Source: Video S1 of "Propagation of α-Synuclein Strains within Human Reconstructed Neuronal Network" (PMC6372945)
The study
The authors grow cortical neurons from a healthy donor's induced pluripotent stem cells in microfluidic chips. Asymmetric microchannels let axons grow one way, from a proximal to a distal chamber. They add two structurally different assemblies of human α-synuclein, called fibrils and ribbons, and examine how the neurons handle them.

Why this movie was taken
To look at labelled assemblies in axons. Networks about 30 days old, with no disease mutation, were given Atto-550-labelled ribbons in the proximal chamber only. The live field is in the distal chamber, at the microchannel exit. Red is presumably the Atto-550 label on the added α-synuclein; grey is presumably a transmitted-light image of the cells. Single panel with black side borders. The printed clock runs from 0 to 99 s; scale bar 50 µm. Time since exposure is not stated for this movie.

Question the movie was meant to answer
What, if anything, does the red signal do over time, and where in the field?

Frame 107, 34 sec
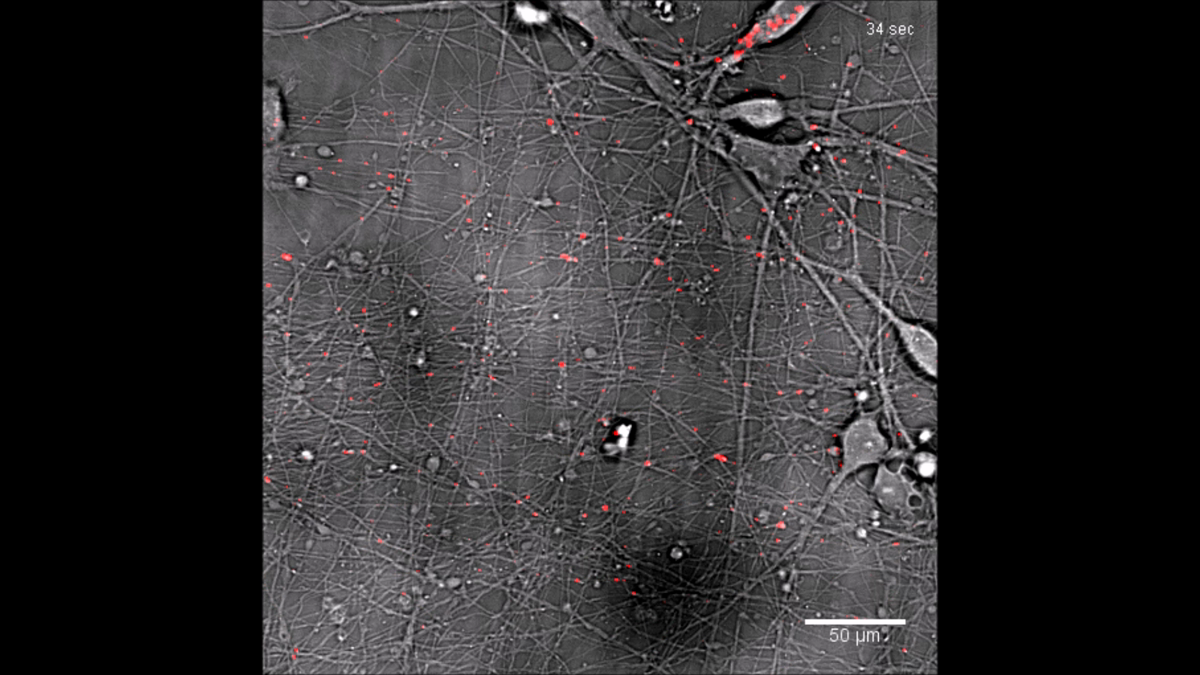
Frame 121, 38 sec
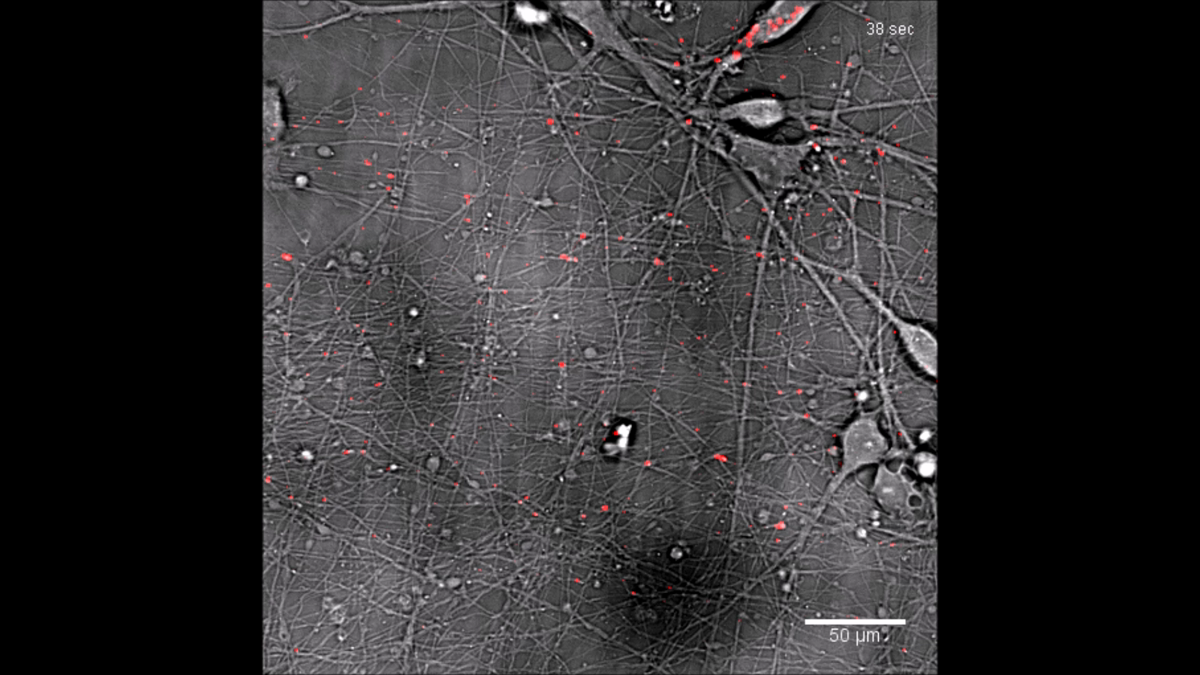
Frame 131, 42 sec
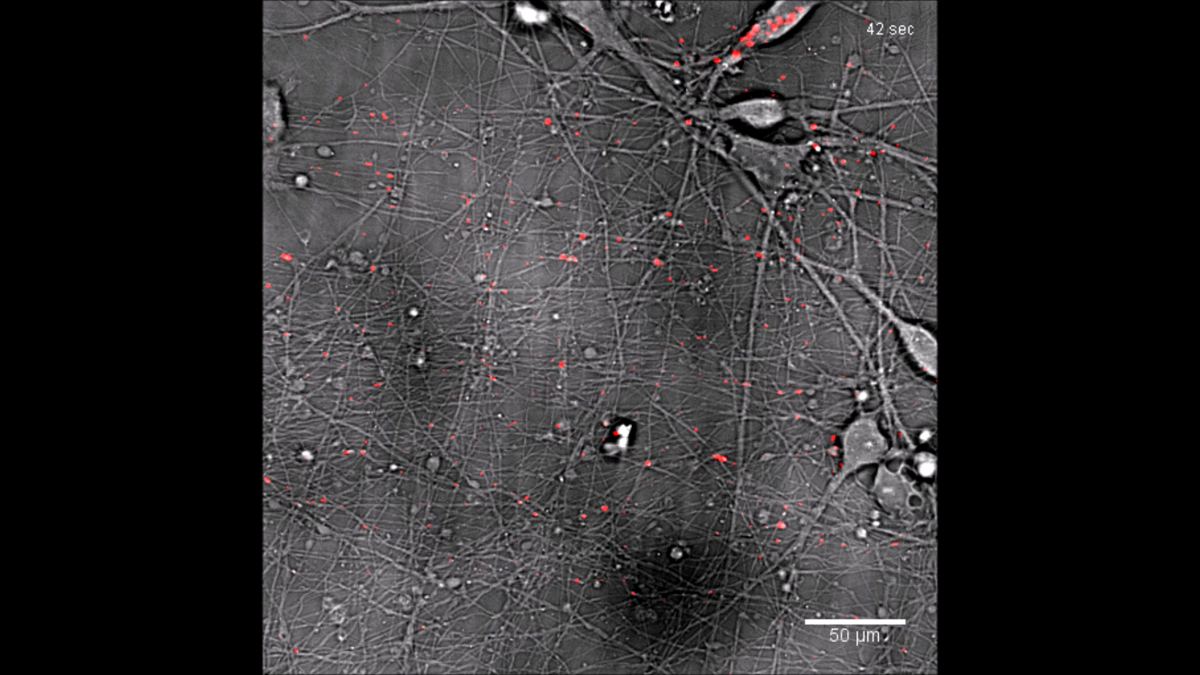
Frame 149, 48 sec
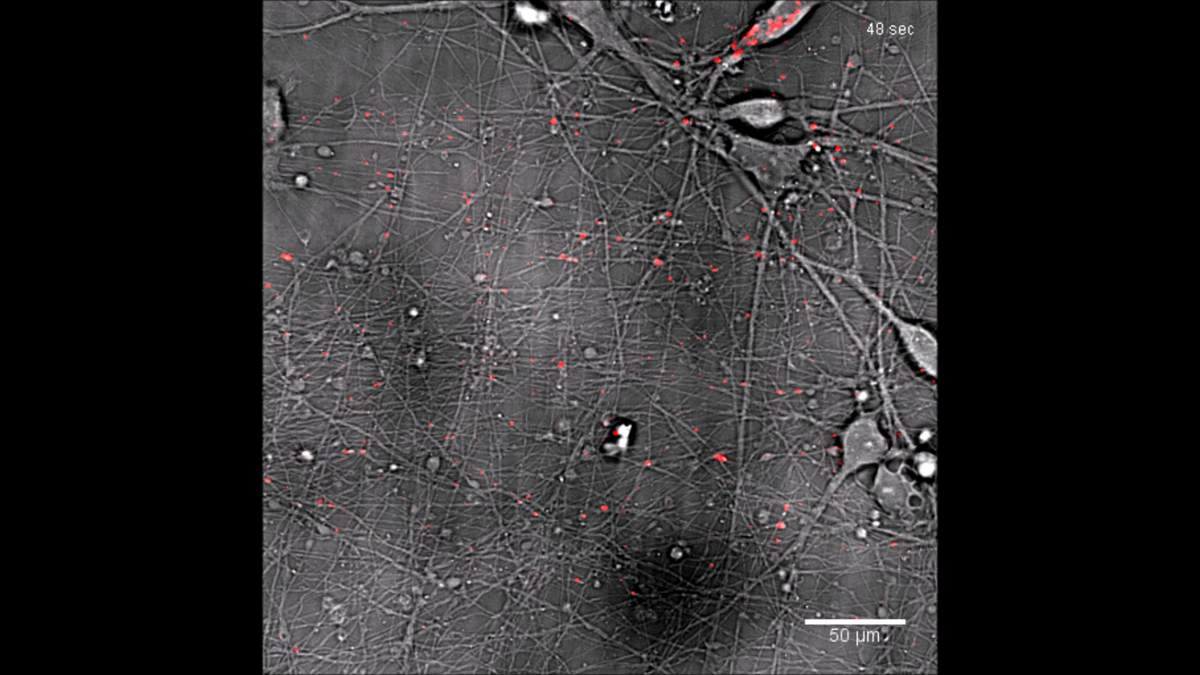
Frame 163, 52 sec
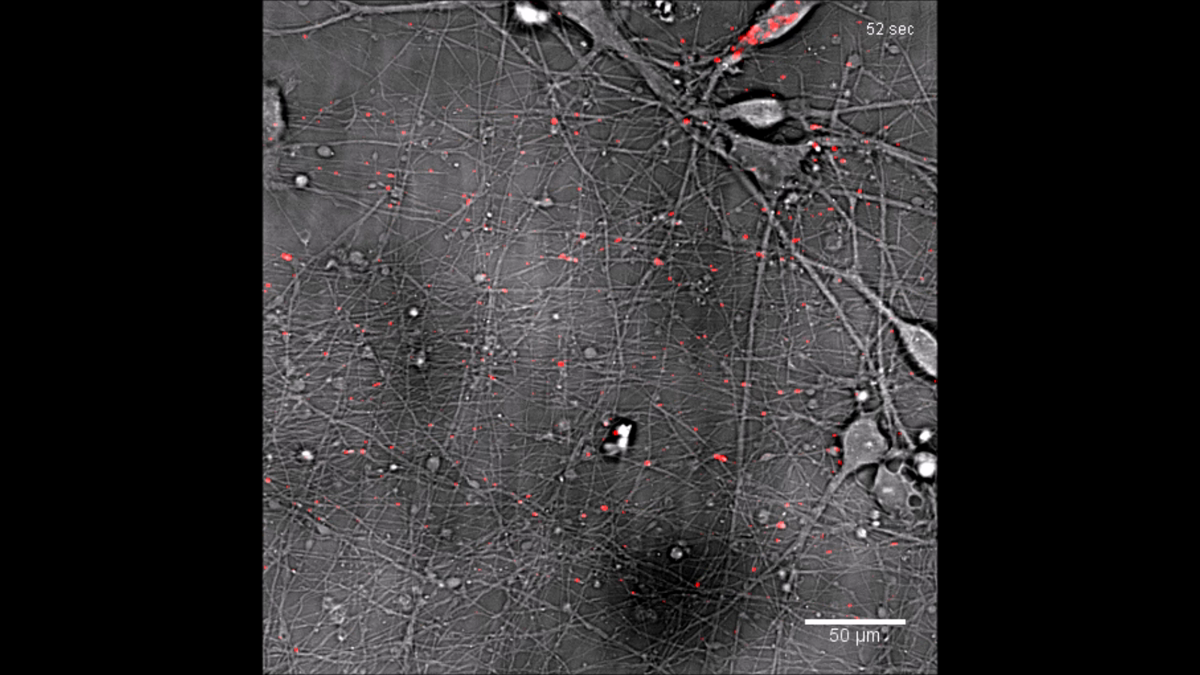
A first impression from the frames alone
Several long runs sit near the same very high speed of about 8 µm/s, in both directions. Frames: at least four separate runs are close to 8 µm/s with hardly a pause: below the paired somata (34-48 s), beside the most distal neuron (50-52 s, away from the somata), and two far out in the mat (71-77 s and 95-99 s). One small punctum crosses roughly 300 µm in about 50 s. Established: fast vesicle transport in axons is usually about 1-5 µm/s, and endolysosomes are often slower. Inference: the runs may form a distinct low-load, highly processive class rather than the tail of one broad distribution, for example small early carriers separate from slow, bright endolysosomes. Because the class appears in both directions, motor type alone need not explain it. An error in the clock or scale bar must be excluded first.

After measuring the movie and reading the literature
The 8 µm/s runs may reflect mis-scaled bar
Some red specks really do glide for long distances almost without pausing, but their apparent 8 µm/s is about twice the speed that the same paper plots, probably because the movie's scale bar is off, and a separate class of fast carriers could not be shown.

The two tests that would settle this finding could not be run: no raw metadata or objective was available, and no track in Figure 2B was matched to the movies. The scale argument below is therefore inference.

What is seen: labelled α-synuclein specks make long, nearly pause-free runs. In Video S1 one enters at the left edge, passes below the paired cell bodies and crosses 337 µm by the printed bar in about 43 s; its kymograph is one straight line, as are 3 of 3 runs checked this way. Under strict tracking 12 of 107 moving tracks are at 7 µm/s or more, 10 of 52 rightward and 2 of 55 leftward, against 1-3 tracks of any speed from time-shuffled frames. So the observation stands for this movie. In Video S2 8 of 39 rightward and 0 of 35 leftward tracks are that fast, with a higher false background.

What the number means is doubtful. The clock fits the stated 600 ms interval. The bar fits the paper poorly. Rightward tracks average 4.8 and 5.0 µm/s, against 2.7 and 2.6 published, and the plot holds nothing above about 4.4. Plotted travel lengths pile up near 165 µm, half the printed field, though specks cross it fully. A clock error cannot stretch distance. Dead cells and somata look too large by the movie's bar compared with Figure 2A. The simplest account is a bar about twofold off. Against it: leftward ratios are 2.8 and 2.0, dead-cell ratio is 1.4-1.7, and the mean lengths of my linked tracks are already shorter than published before halving, probably because automatic tracks fragment. The reverse error, in Figure 2, is not excluded.

A separate fast class is not shown. In Video S1 one and two components nearly tie, so it is not excluded either. Video S2 rightward favours one; Video S2 leftward favours several, all below 6 µm/s. Plotted ribbon speeds show a small gap by eye. Fast rightward specks are dimmer in Video S1 but not in Video S2, so 'small early carriers' has no consistent support, and no carrier marker was imaged.

The claim that both directions share one speed is weak: 2 of 55 and 0 of 35 leftward. Some opposite runs follow steep fibres from the right edge, possibly axons of distal neurons; polarity is not visible.

The nearest other paper opened, PMC12009960, reports slower retrograde specks (1.11 µm/s) and no outward ones. What is left as new is a calibration mismatch between these movies and Figure 2, which anyone re-measuring them should resolve first.

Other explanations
1) Bar and clock true, Fig 2C/D about twofold too low: ~17%. For: the supplement states a 50 µm bar; clock agrees with Methods. Against: cell sizes; usual fast transport is 1-5 µm/s (established knowledge).
2) Clip thinned threefold from a 5 min film but stamped at 600 ms: ~5%. For: 500/3 is close to the ~166 images in 99 s. Against: cannot explain lengths; would give rightward means ~1.6 µm/s. Motion blur could not decide (slope 0.03).
3) Both scales right, Fig 2 data taken from other fields or magnification, or fast tracks not sampled: ~8%. Would have to hold for both movies.
4) Linking error: excluded for the 3 kymographed runs, not for every counted track; true of my loose counts.
5) Distinct fast class (a separate question from scale, ~10%). Strict Video S1: one against two Gaussians 229.8 v 230.9 rightward, 228.3 v 230.7 leftward: a near tie, so neither shown nor excluded at n=52 and 55. Strict Video S2 rightward favours one (170.1 v 175.6). Against my reading: Video S2 leftward favours three components (130.1, 121.6, 117.8), but its humps are below 6 µm/s; the loose Video S1 rightward set looked two-humped (Silverman p 0.01) but is contaminated; and plotted ribbon anterograde points show a gap near 1.7-2.0 µm/s by eye.
6) Both directions share one speed: 10 of 52 against 2 of 55, then 8 of 39 against 0 of 35, so it is poorly supported. Axon polarity is not visible, so 'retrograde' is not shown; distal neurons' axons are possible.

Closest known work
PMC6372945 (source, passages opened): same specks and assay, speeds plotted at about half the printed movie values. New here is only the mismatch between movies and Fig 2, not a biological result.
PMC12009960 (opened, nearest other paper): human midbrain neurons, labelled fibrils in microchannels, retrograde 1.11+/-0.13 µm/s, no anterograde specks; cites the source's 1.3 µm/s; 5 s sampling. Differs in cell type and absence of fast outward runs.
PMC4148448 (opened): rabies virus and NGF carriers in mouse sensory axons split into slow and fast groups at 1.01 µm/s; same kind of claim, other cargo and far slower.
PMC9118757 (opened): fibrils and ribbons in mouse cortical neurons; relative velocity changes in passages read.
PMC4789229 (opened, no speed passages found): two-way fibril transport in mouse neurons, from the abstract.

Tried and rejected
Loose tracking and its two-humped rightward speeds: rejected, because time-shuffled frames gave 143 tracks. Injected specks: 59 injected, 216 tracks returned, so speeds were covered but many false tracks added. Motion blur as a test for thinned frames: no usable slope. Fig 2B matched to Video S2 as a direct calibration: no match in the kymographs made, search not exhaustive. Small-and-dim-equals-fast: brightness-speed correlation only -0.25 and -0.13 in Video S1; fast rightward specks are dimmer (median 41.8 v 66.8) there but not in Video S2 (27.8 v 22.6). Repeated frames removed; blended encoding frames near 5-11 noted.

